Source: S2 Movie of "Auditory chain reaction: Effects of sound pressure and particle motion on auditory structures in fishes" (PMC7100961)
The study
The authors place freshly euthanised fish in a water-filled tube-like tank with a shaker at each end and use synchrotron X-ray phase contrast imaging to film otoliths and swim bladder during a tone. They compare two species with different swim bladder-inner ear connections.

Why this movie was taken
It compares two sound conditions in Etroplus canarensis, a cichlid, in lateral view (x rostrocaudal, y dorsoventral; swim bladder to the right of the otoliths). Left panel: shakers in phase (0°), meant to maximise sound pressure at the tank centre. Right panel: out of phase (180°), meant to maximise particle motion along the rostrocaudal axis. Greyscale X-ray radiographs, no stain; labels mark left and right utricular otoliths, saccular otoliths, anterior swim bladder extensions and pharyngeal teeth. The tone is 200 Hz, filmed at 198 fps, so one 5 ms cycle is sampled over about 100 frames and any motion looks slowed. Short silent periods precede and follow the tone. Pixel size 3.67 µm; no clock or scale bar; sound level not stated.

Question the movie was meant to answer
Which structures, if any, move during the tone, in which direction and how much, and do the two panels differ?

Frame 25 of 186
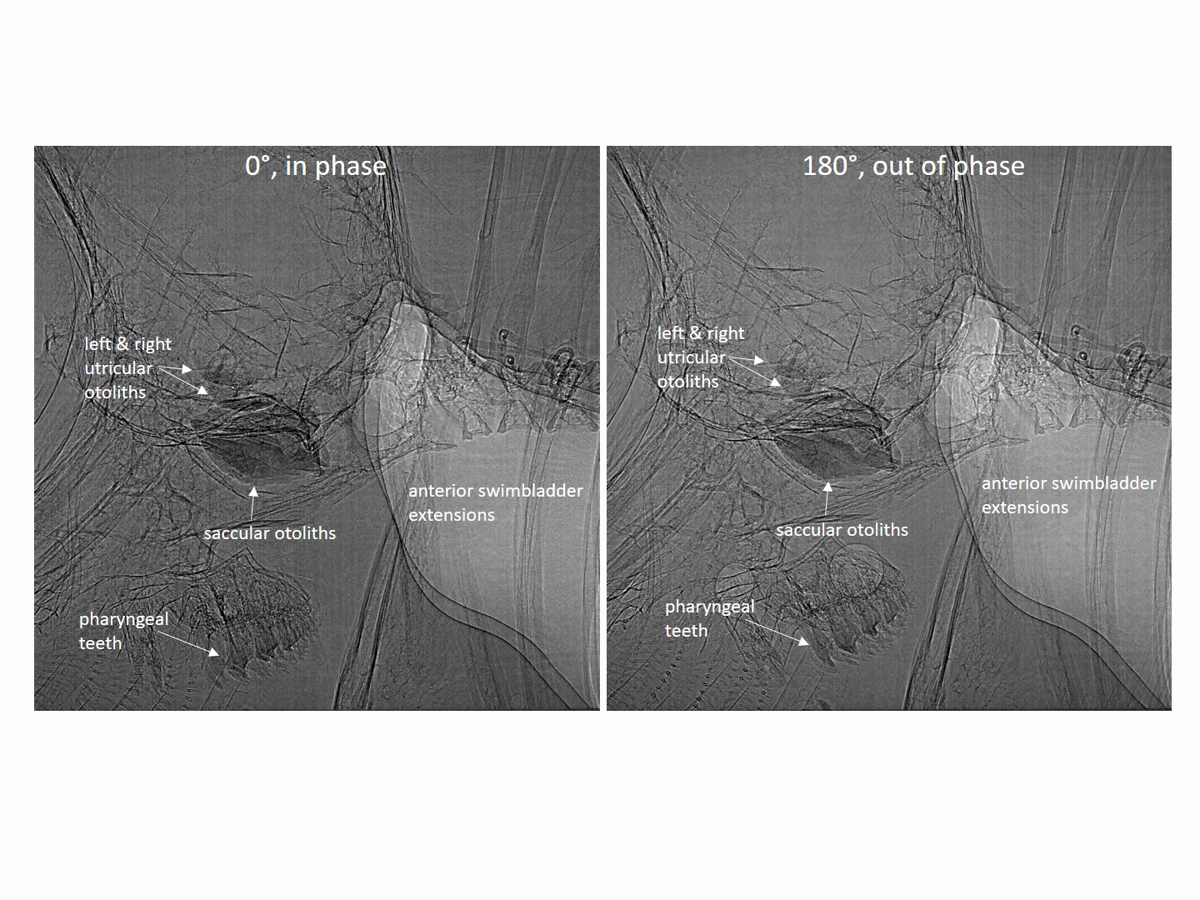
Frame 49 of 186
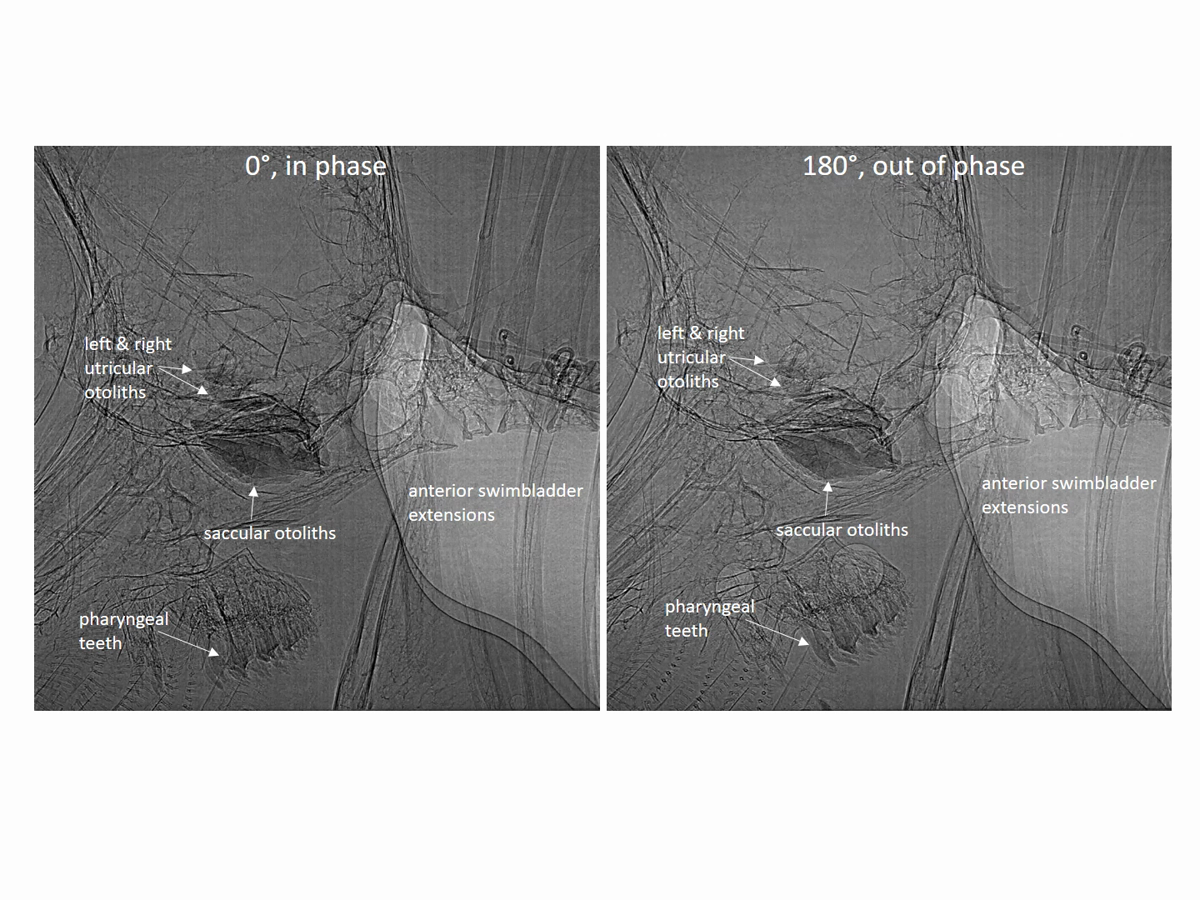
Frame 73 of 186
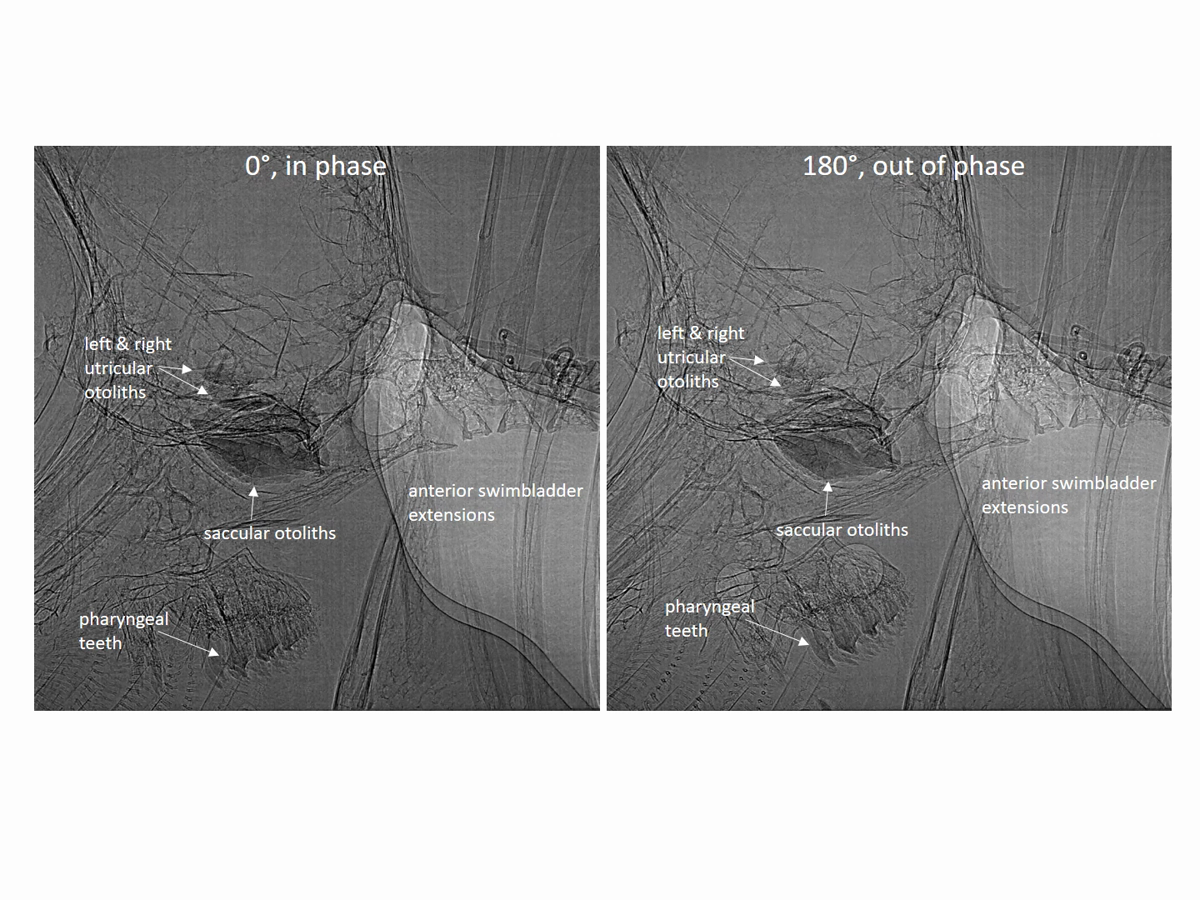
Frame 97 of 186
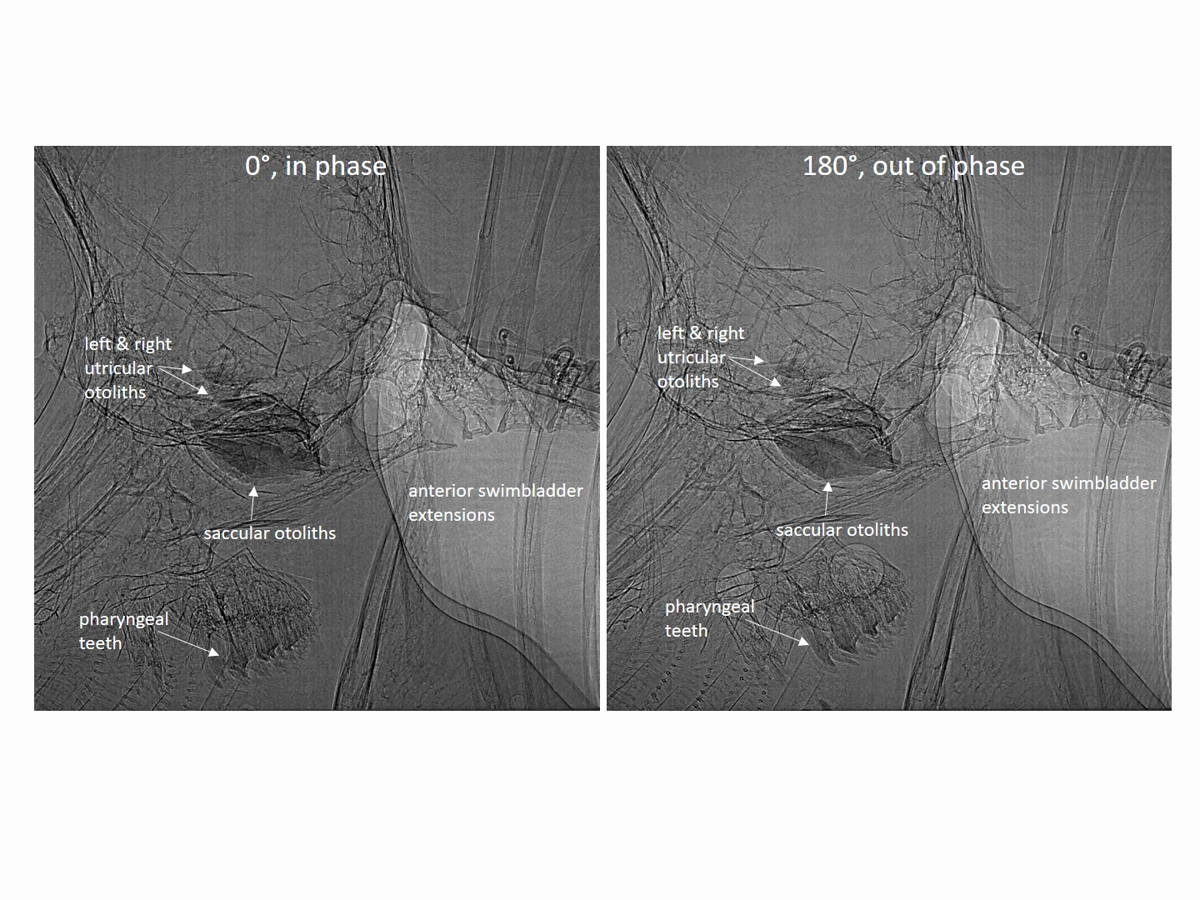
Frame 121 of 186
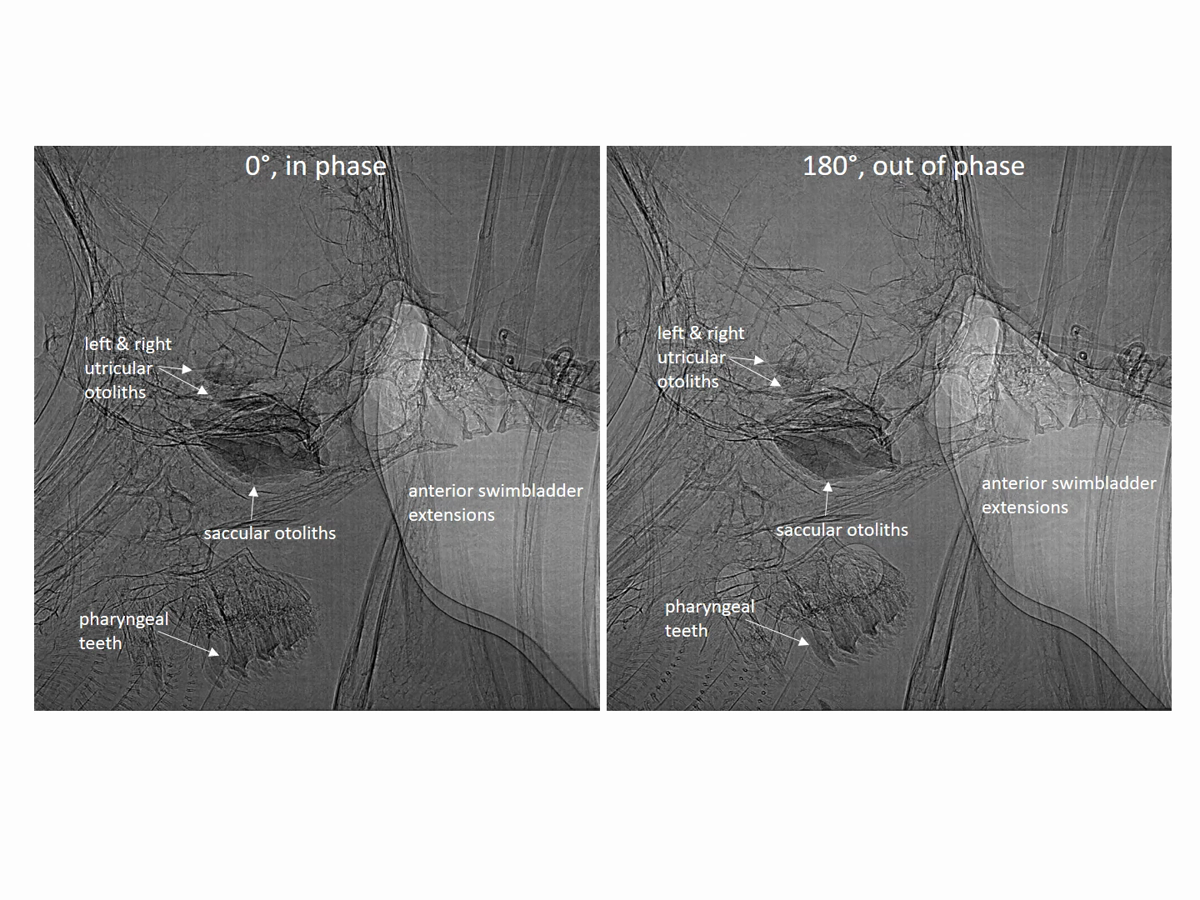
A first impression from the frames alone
The extension fronts advance toward the ear as the ventral bladder wall moves inward. In the frames, as measured in the notes, the extension fronts move about 16 µm rostrocaudally and go forward while the ventral wall moves inward. A uniformly pulsating gas body would move all its walls inward together. Inference: the bladder changes shape as well as volume. Gas may be pushed into compliant extensions, the wall may hinge on the skull, or part of the outline may tilt through the projection. A shape mode would deliver motion to the ear with opposite sign to the main chamber.

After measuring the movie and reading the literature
One fish's bladder front bulges as belly retracts
In one dead cichlid exposed to a 200 Hz pressure tone, the lower front outlines of the swim bladder extensions move toward the ear while the upper lobe and belly wall move inward, but the one other fish filmed from the side does not show this opposition.

What cannot be tested comes first. Only tomography could show whether the wall truly advances, and no frequency sweep is available. The one repeat that could be run came out against a general claim: the opposition is present in 1 of 2 fish filmed from the side.

When sound pressure squeezes a gas bladder, the simplest expectation is that all walls move inward together. In the main fish the visible outline does not. During the in-phase tone both lower front lines of the extensions (2 of 2) move 12-16 um peak to peak, and the ventral wall 16-23 um. Along their outward normals they are about 163-194 degrees apart, so the fronts go toward the ear as the belly wall retracts. Two further tracking methods give the same sign, with correlations of -0.94 to -0.96. Brightness places gas behind both lines. The upper lobe moves with the ventral wall, so the first reader's wording needs narrowing to the lower fronts. In the out-of-phase panel the fronts, lobe and upper outline move together by 4-6 um and the ventral wall by under 3 um.

In the second fish (S1), the front lines follow the ventral wall with a lag of 17-68 degrees. A higher line there does oppose the ventral wall, but nearby bone moves by a similar amount, so it cannot be assigned to the bladder. In the frontal movie two methods disagree about the medial wall, and I draw nothing from it.

The best reading is a shape change in a bladder partly bound to bone. In a close relative the extension is fixed to a thin lamella and its pad closes a skull opening. The still rim near the sign change fits this, but cause is inferred. A tilt or sideways bulge that shifts the outline remains a serious rival. That the ear receives motion of opposite sign is untested, and so is any role of gas filling or sound level.

The source paper already says that parts of the wall move along different axes and in opposite directions, and plots two antiphase points in a dorsal view of another fish. What remains is narrow: the sign of front against ventral wall in this fish, and the fact that Fig 6 boxes 1 and 2 lie just ahead of the moving lines. That placement may explain why the plot shows little bladder motion. The remaining figures of this species that I opened, including Fig 4, Fig 7 and S2 Fig, plot otoliths and bone rather than bladder walls.

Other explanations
1. Silhouette effect, about 0.35: tilt or sideways bulging shifts a tangent outline without true advance. For: single projection, left and right superimposed. Against: both lines share phase and a clear gas side; neither point excludes a symmetric outline shift.
2. Whole-body motion, about 0.02: at 180 deg the fronts, lobe and outline move together at 4-6 um, and bone at 0 deg moves only 2-6 um.
3. Playback, compression or aliasing artefact, about 0.02: one alias cannot reverse the relative sign of walls in the same frames; silent noise is low and the injected shift was recovered.
4. State of this fish (gas filling, pinning, level) sets which walls oppose. Compatible with the best explanation or rival 1, and would account for S1. Fig 4 shows otolith motion depends on level, but the levels of S1 and S2 Movies are not given. Untested.

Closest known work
Nearest: PMC7100961 (source, opened). Same: this fish and movie, with opposite-direction wall motion stated in general. Left as new: only the sign of lower front against ventral wall in this one fish, its absence at 180 deg, and the placement of the Fig 6 boxes.
PMC5814409 (opened, passages): E. maculatus; otoliths and extension out of phase along x; no wall-to-wall comparison in the passages read.
PMC3720219 (opened, passages): E. maculatus anatomy of the lamella and pad; proposes a vibrating pad; no motion measured in the passages read.
PMC8778803 and PMC12439379 (opened, passages): tomographic set-ups that could test this; no cichlid wall comparison in the passages read.
PMC10716664 (opened, passages): midshipman bladder with horns, modelled displacement at rostral, dorsal, midline and ventral points; other species, phase between points not seen in the passages read.

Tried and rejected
Against or unclear, all reported:
- S1 lower fronts do not oppose: relative phase 17-39 deg, 35-62 deg, 34-68 deg. Amplitudes there are unstable (32 or 73 um for the ventral wall), so no S1 amplitude is claimed.
- S1 also has an upper front line that does move opposite to the ventral wall (7-14 um, about -143 to -146 deg). Neighbouring bone moves by a similar amount, so bladder and bone cannot be separated there. It is not the same place as in the main movie.
- S3: the medial wall of the left extension came out 144 deg from the lateral wall by one method and -36 deg by another. Raw kymographs show adjacent edges moving oppositely. Unresolved, not used either way. My first report summed this up only as mixed edges.
Rejected: uniform breathing of the outline in the main fish; the whole extension opposing the main chamber; gas in front of the lines; rigid motion.
The automatic gas side for the S1 ventral wall was wrong (background gradient), so visible geometry was used in checks.

